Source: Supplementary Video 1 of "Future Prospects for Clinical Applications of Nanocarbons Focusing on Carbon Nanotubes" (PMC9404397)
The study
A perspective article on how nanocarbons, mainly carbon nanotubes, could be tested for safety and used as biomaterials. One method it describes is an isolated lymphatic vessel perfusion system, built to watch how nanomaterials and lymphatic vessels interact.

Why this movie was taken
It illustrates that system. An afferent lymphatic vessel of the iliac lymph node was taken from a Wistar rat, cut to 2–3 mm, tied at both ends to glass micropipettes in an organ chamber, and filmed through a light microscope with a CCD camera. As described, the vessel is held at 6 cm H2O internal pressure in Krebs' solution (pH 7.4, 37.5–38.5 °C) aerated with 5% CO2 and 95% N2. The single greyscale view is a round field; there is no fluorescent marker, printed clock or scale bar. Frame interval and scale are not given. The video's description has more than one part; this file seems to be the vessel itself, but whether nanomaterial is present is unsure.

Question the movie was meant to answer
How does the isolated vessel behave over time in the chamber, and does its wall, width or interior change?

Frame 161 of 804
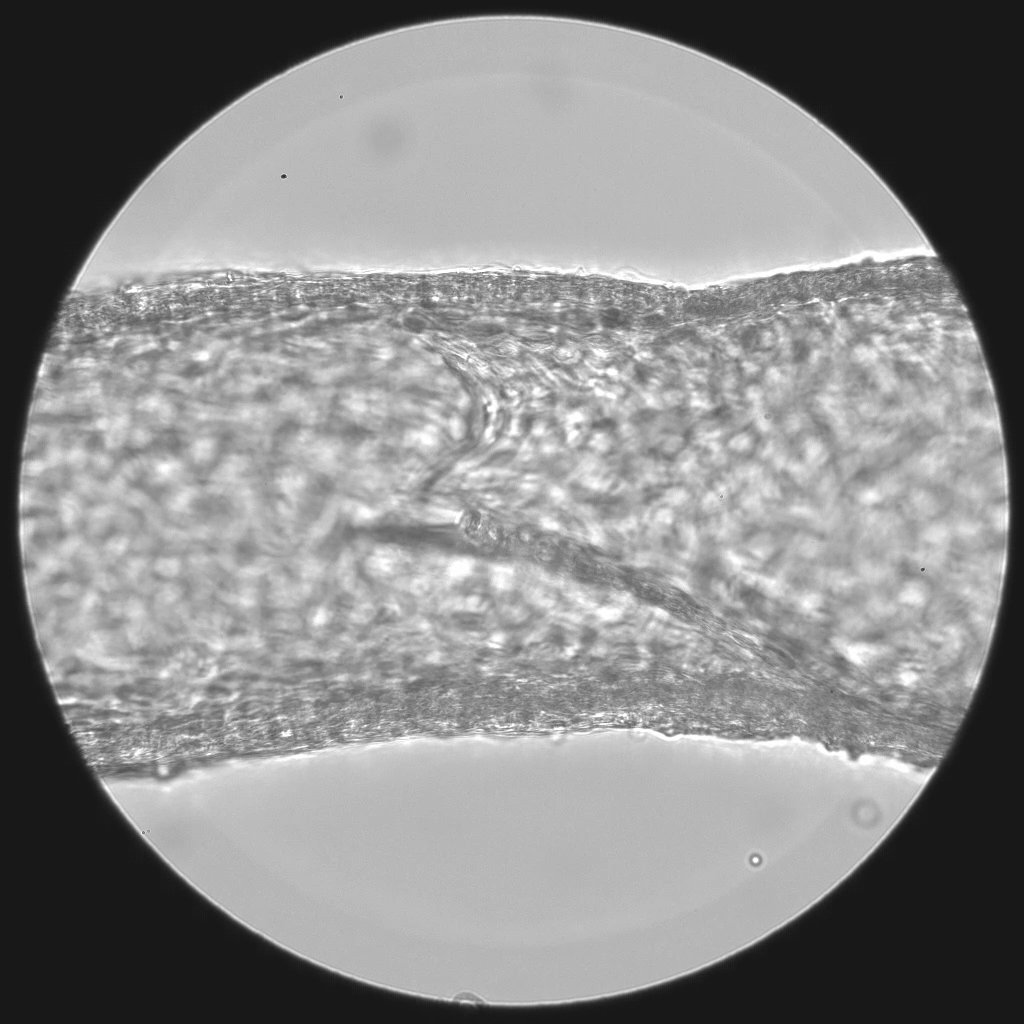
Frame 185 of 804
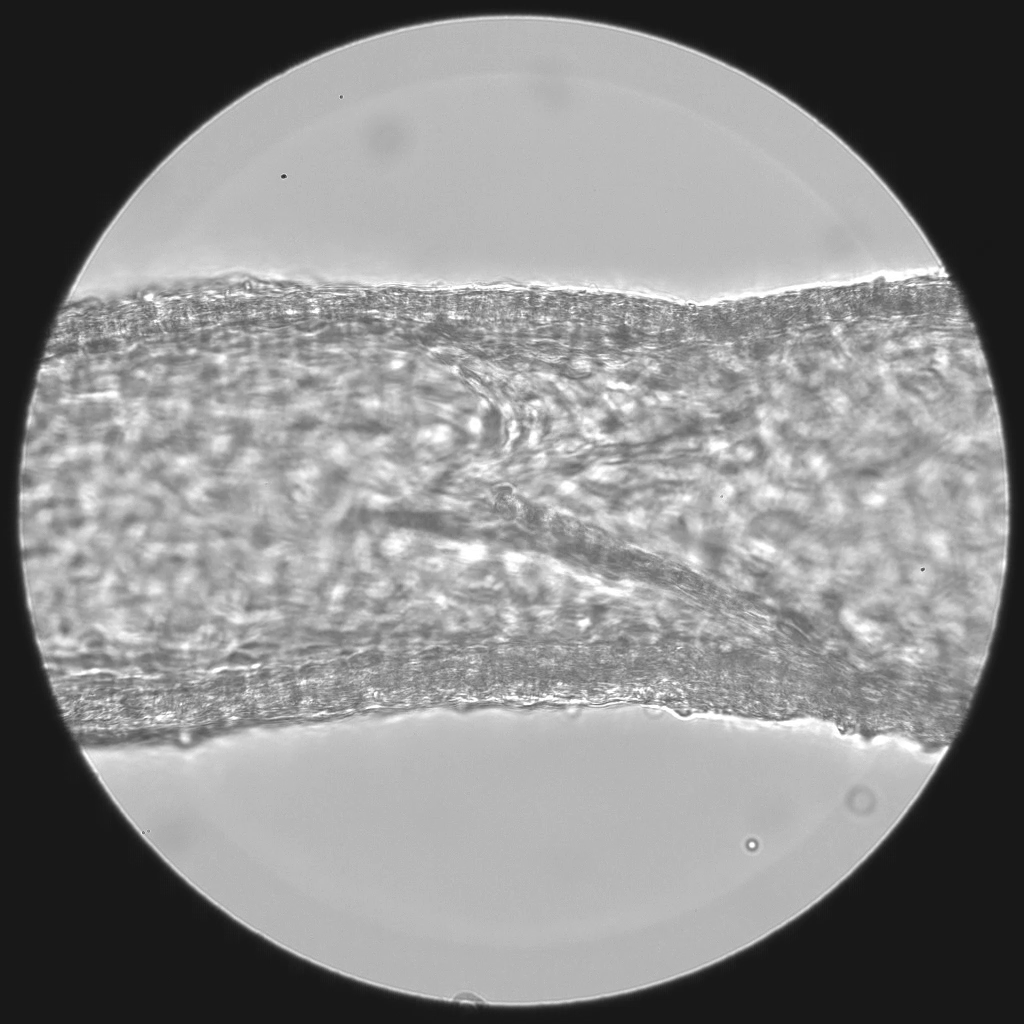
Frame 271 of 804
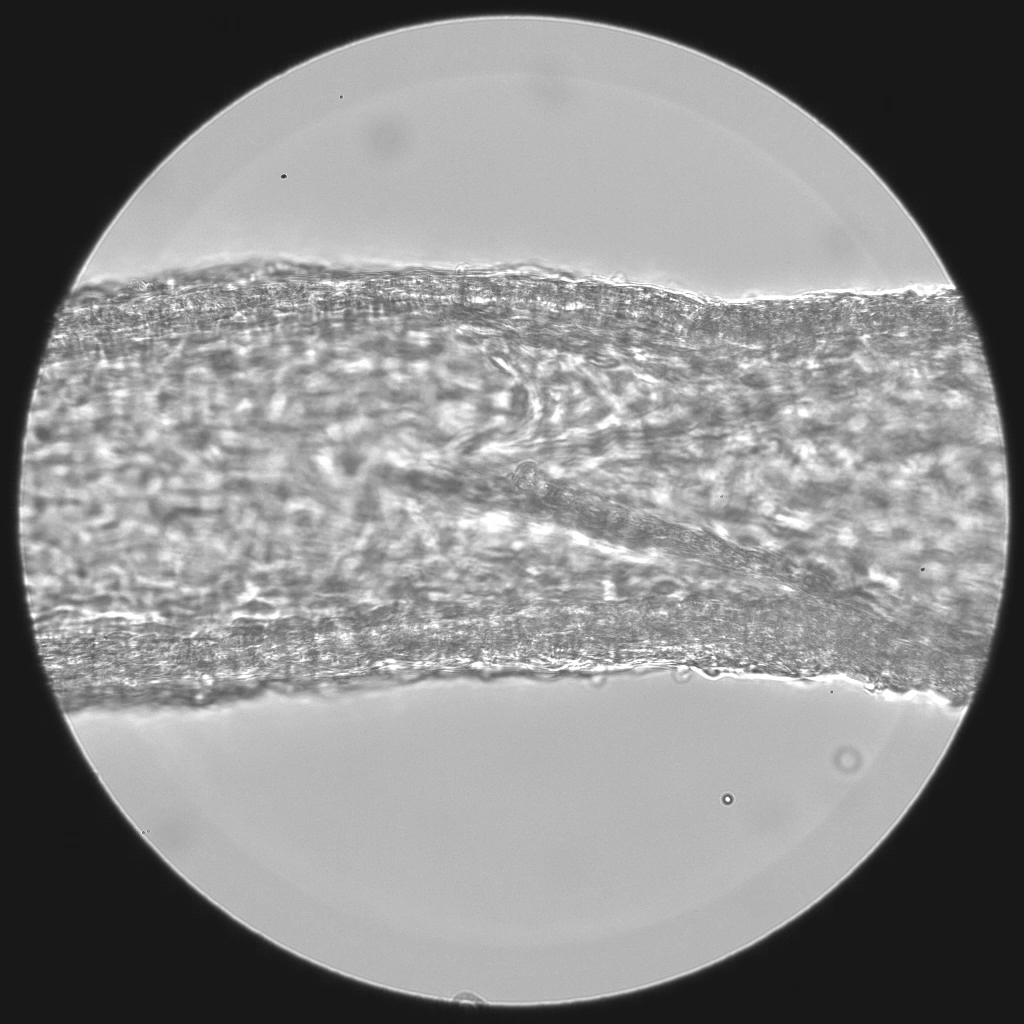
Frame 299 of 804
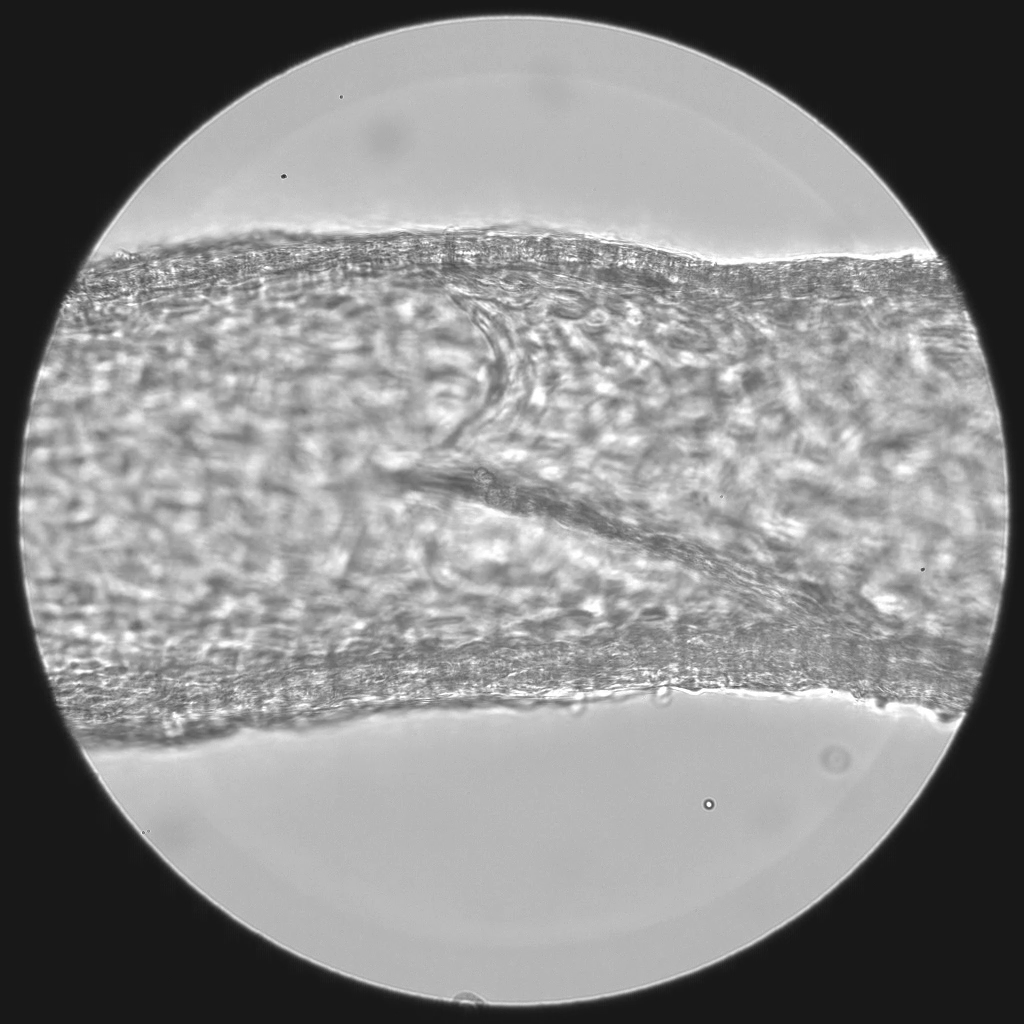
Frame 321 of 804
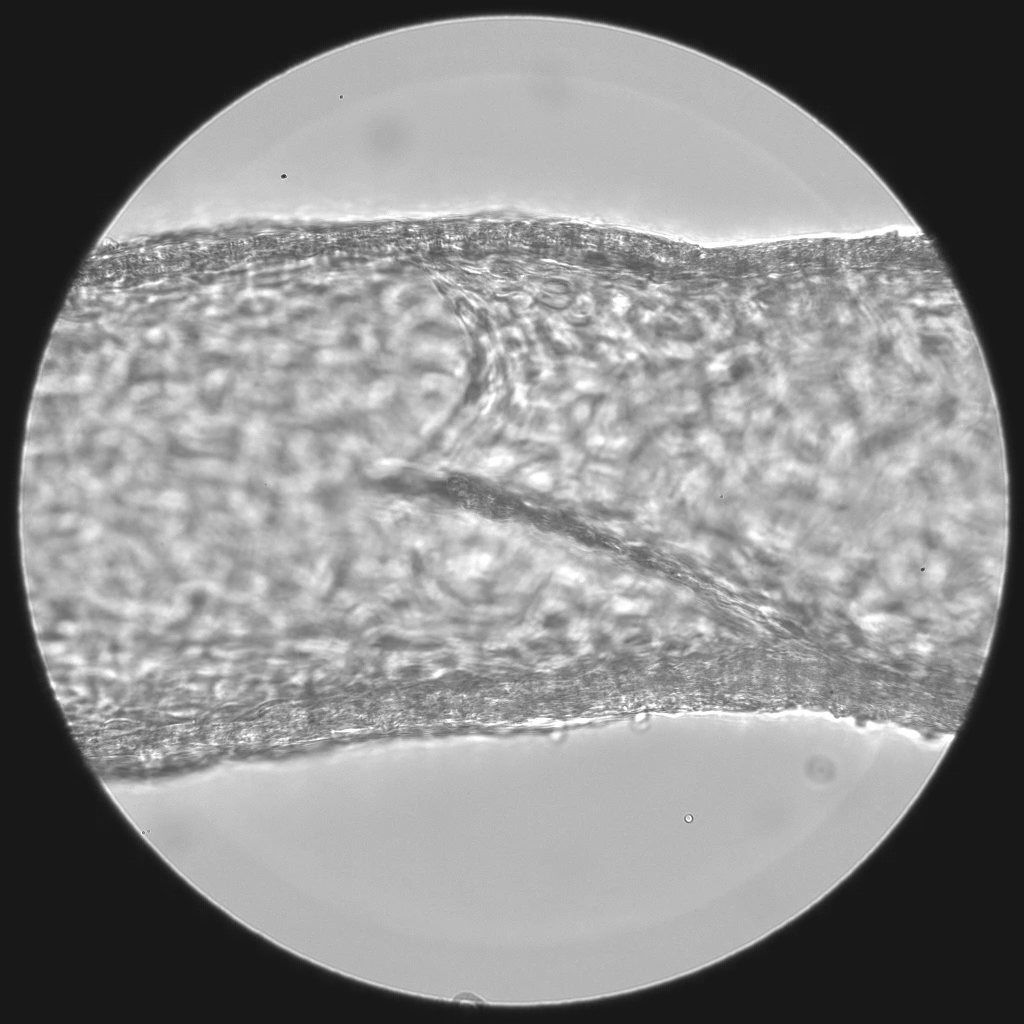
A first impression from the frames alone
The valve takes different shapes at similar vessel width during contraction and refilling. At similar widths the leaflets do not retrace their path. While narrowing (139-161, 479-501), the upper fold is sharply kinked and the lower leaflet has a long, dark, blurred tip beyond the round body. While widening (321, 663), the upper fold is a smooth arc and the lower leaflet is a thin, sharp, nearly straight band. The loop repeats in both beats. If wall spacing alone set leaflet shape, the two branches would match. The difference suggests another variable, such as pressure across the valve changing sign or size, slow viscoelastic recovery of the leaflets, or the valve turning or changing depth. A diameter-independent loop could reveal valve loading even when no opening is resolved.

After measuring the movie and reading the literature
Lymph valve leaflet retraces a loop each beat
In one beating rat lymph vessel, the tip region of one valve flap sat about 1–6% of the vessel width lower while the vessel narrowed than when it widened back to the same width, in 5 of 5 beats across two movies, but what causes this is untested and slight turning of the vessel is not excluded.

The cause of this loop could not be tested: pressure, flow, focus series and roll were not recorded or measured. What follows concerns one vessel and apparently one valve, seen in two movies.

The valve's leaflets point left, toward the outflow. The claim was that they take different shapes at similar vessel width when narrowing and widening. The frames first compared were not equally wide: 527 and 483 px narrowing against 540 and 542 px widening. With matched frames, the claim splits in two. The upper fold almost superimposes on the two strokes; it may turn more sharply while narrowing, but that trace is imperfect. The lower leaflet does differ. With both walls aligned, its tip region sits 13–24 px lower while narrowing in 6 of 6 pairs from 2 of 2 beats. The same phase repeats within about 1 px a beat later, though control pairs on one stroke differ by up to 7.5 px. The long dark blurred tip is real.

Part of the missing variable is simply other places along the wall. The left end leads the right, so at about 480 px at the leaflet tip, width near the base is 486 px on the way in and 433 px on the way out, with the midline 35 px apart. Wall material has moved 11–38 px to the right. "Similar width" thus hid a loop in wall shape. The leaflet offset survives wall alignment.

In the nanotube movie the midline swings only 14 px instead of 50, yet the leaflet again sits lower while narrowing in 9 of 9 pairs from 3 of 3 beats, by 0.012–0.031 of the width, against about 0.04–0.055 near the tip in the main movie. That argues against sideways sway as the cause. Widths there still differ by 3–15 px.

Evidence also goes the other way. The offset is not cleanly greatest at the tip: it returns to 10–14 px at x=680, and two of four main pairs show none at x=520. Nearby wall texture shares part of it and hints at a few degrees of twist. Tracking leaflet points directly failed. So I favour changing leaflet load plus wall phase lag at about 45%, with roll or depth close behind.

The source says only that the valve moved with contractions and across the vessel centre; the main text passages and Figure 8 give no leaflet path. The nearest paper opened, PMC10044971, models leaflets under pressure ramps in a valve that is not beating. In nine searches I found no matched-width leaflet loop in a beating vessel, but the original experiment was not open. This is a modest, reproducible detail of known behaviour.

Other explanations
(a) Slight roll or twist of the vessel, or a change of depth, shifting the out-of-focus sheet sideways. For: mid-lumen texture shifts −18 px at x=220, about −6 at 380, −3 at 620 and +9 at 680, which could be a few degrees of twist; the refractile body barely moves by eye while the blurred band does; fine wall texture differs at matched x=450 width. Against: the offset persists in the MWCNT movie with little sway, but roll was not measured there. About 33%.
(b) Pure wall geometry (contraction-wave phase lag). For: the base-width loop is large, and some residual wall loop exists in the MWCNT movie. Against: the residual remains after wall alignment, and relative mid-leaflet position does not close against width at any of six columns (0.029–0.038). About 16% as the whole cause; a likely contributor.
(c) Slow viscoelastic recovery of the leaflet. Cannot be separated from loading here. About 5%.
(d) Tracking noise, a splice or a repeated clip. Against: next-beat difference about 1 px, control-pair error up to 7.5 px, both below the offset; no duplicated consecutive frames; bath particles differ between beats. Under 1%.

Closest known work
NEAREST OPENED: PMC10044971 (passages), 3D valve model opened and closed by pressure ramps, plus passive mouse vessels. Same: leaflet shape set by pressure difference and by wall stiffness before and after the valve. Differs: no beating vessel. What is left as new: a repeated leaflet offset at matched walls during spontaneous beats.
PMC6650476 (passages): simulated pumping with explicit leaflets moved by flow over a cycle; no real leaflet outline at matched width in the passages read.
PMC4742072 (passages): valve as a pressure-switched resistance, biased open; cites both directions of contraction spread. No leaflet images in the passages read.
PMC8357335 (passages): eddies around leaflets in isolated vessels under set gradients; warns of valve asymmetry and out-of-plane motion. No leaflet loop in the passages read.
PMC5608746 (abstract in a check, one model passage): suction in relaxation opens the inlet valve.
From memory, untested: diameter- and history-dependent valve gating in rat mesenteric lymphatics (Davis and colleagues, 2011); not found by title, guessed id not in the collection.

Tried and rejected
First wall tracers caught a bath particle or failed on lumen texture; a check replaced them. Columns beyond x about 650 are unreliable in the MWCNT movie and were not used. The first leaflet trace was mis-seeded. Step-by-step tracking of leaflet material points failed its forward–backward test in many cases and gave mixed-sign residuals, so it neither supports nor refutes the offset. A fold trace in a fixed window lost the fold on widening; its curvature numbers are rejected. Leaflet slope and bow against width use fixed columns and are confounded by the 11–38 px axial shift; relative mid-leaflet position in the same call shares this weakness. Wall alignment replaced them. A check returned nothing and was rerun as a check.

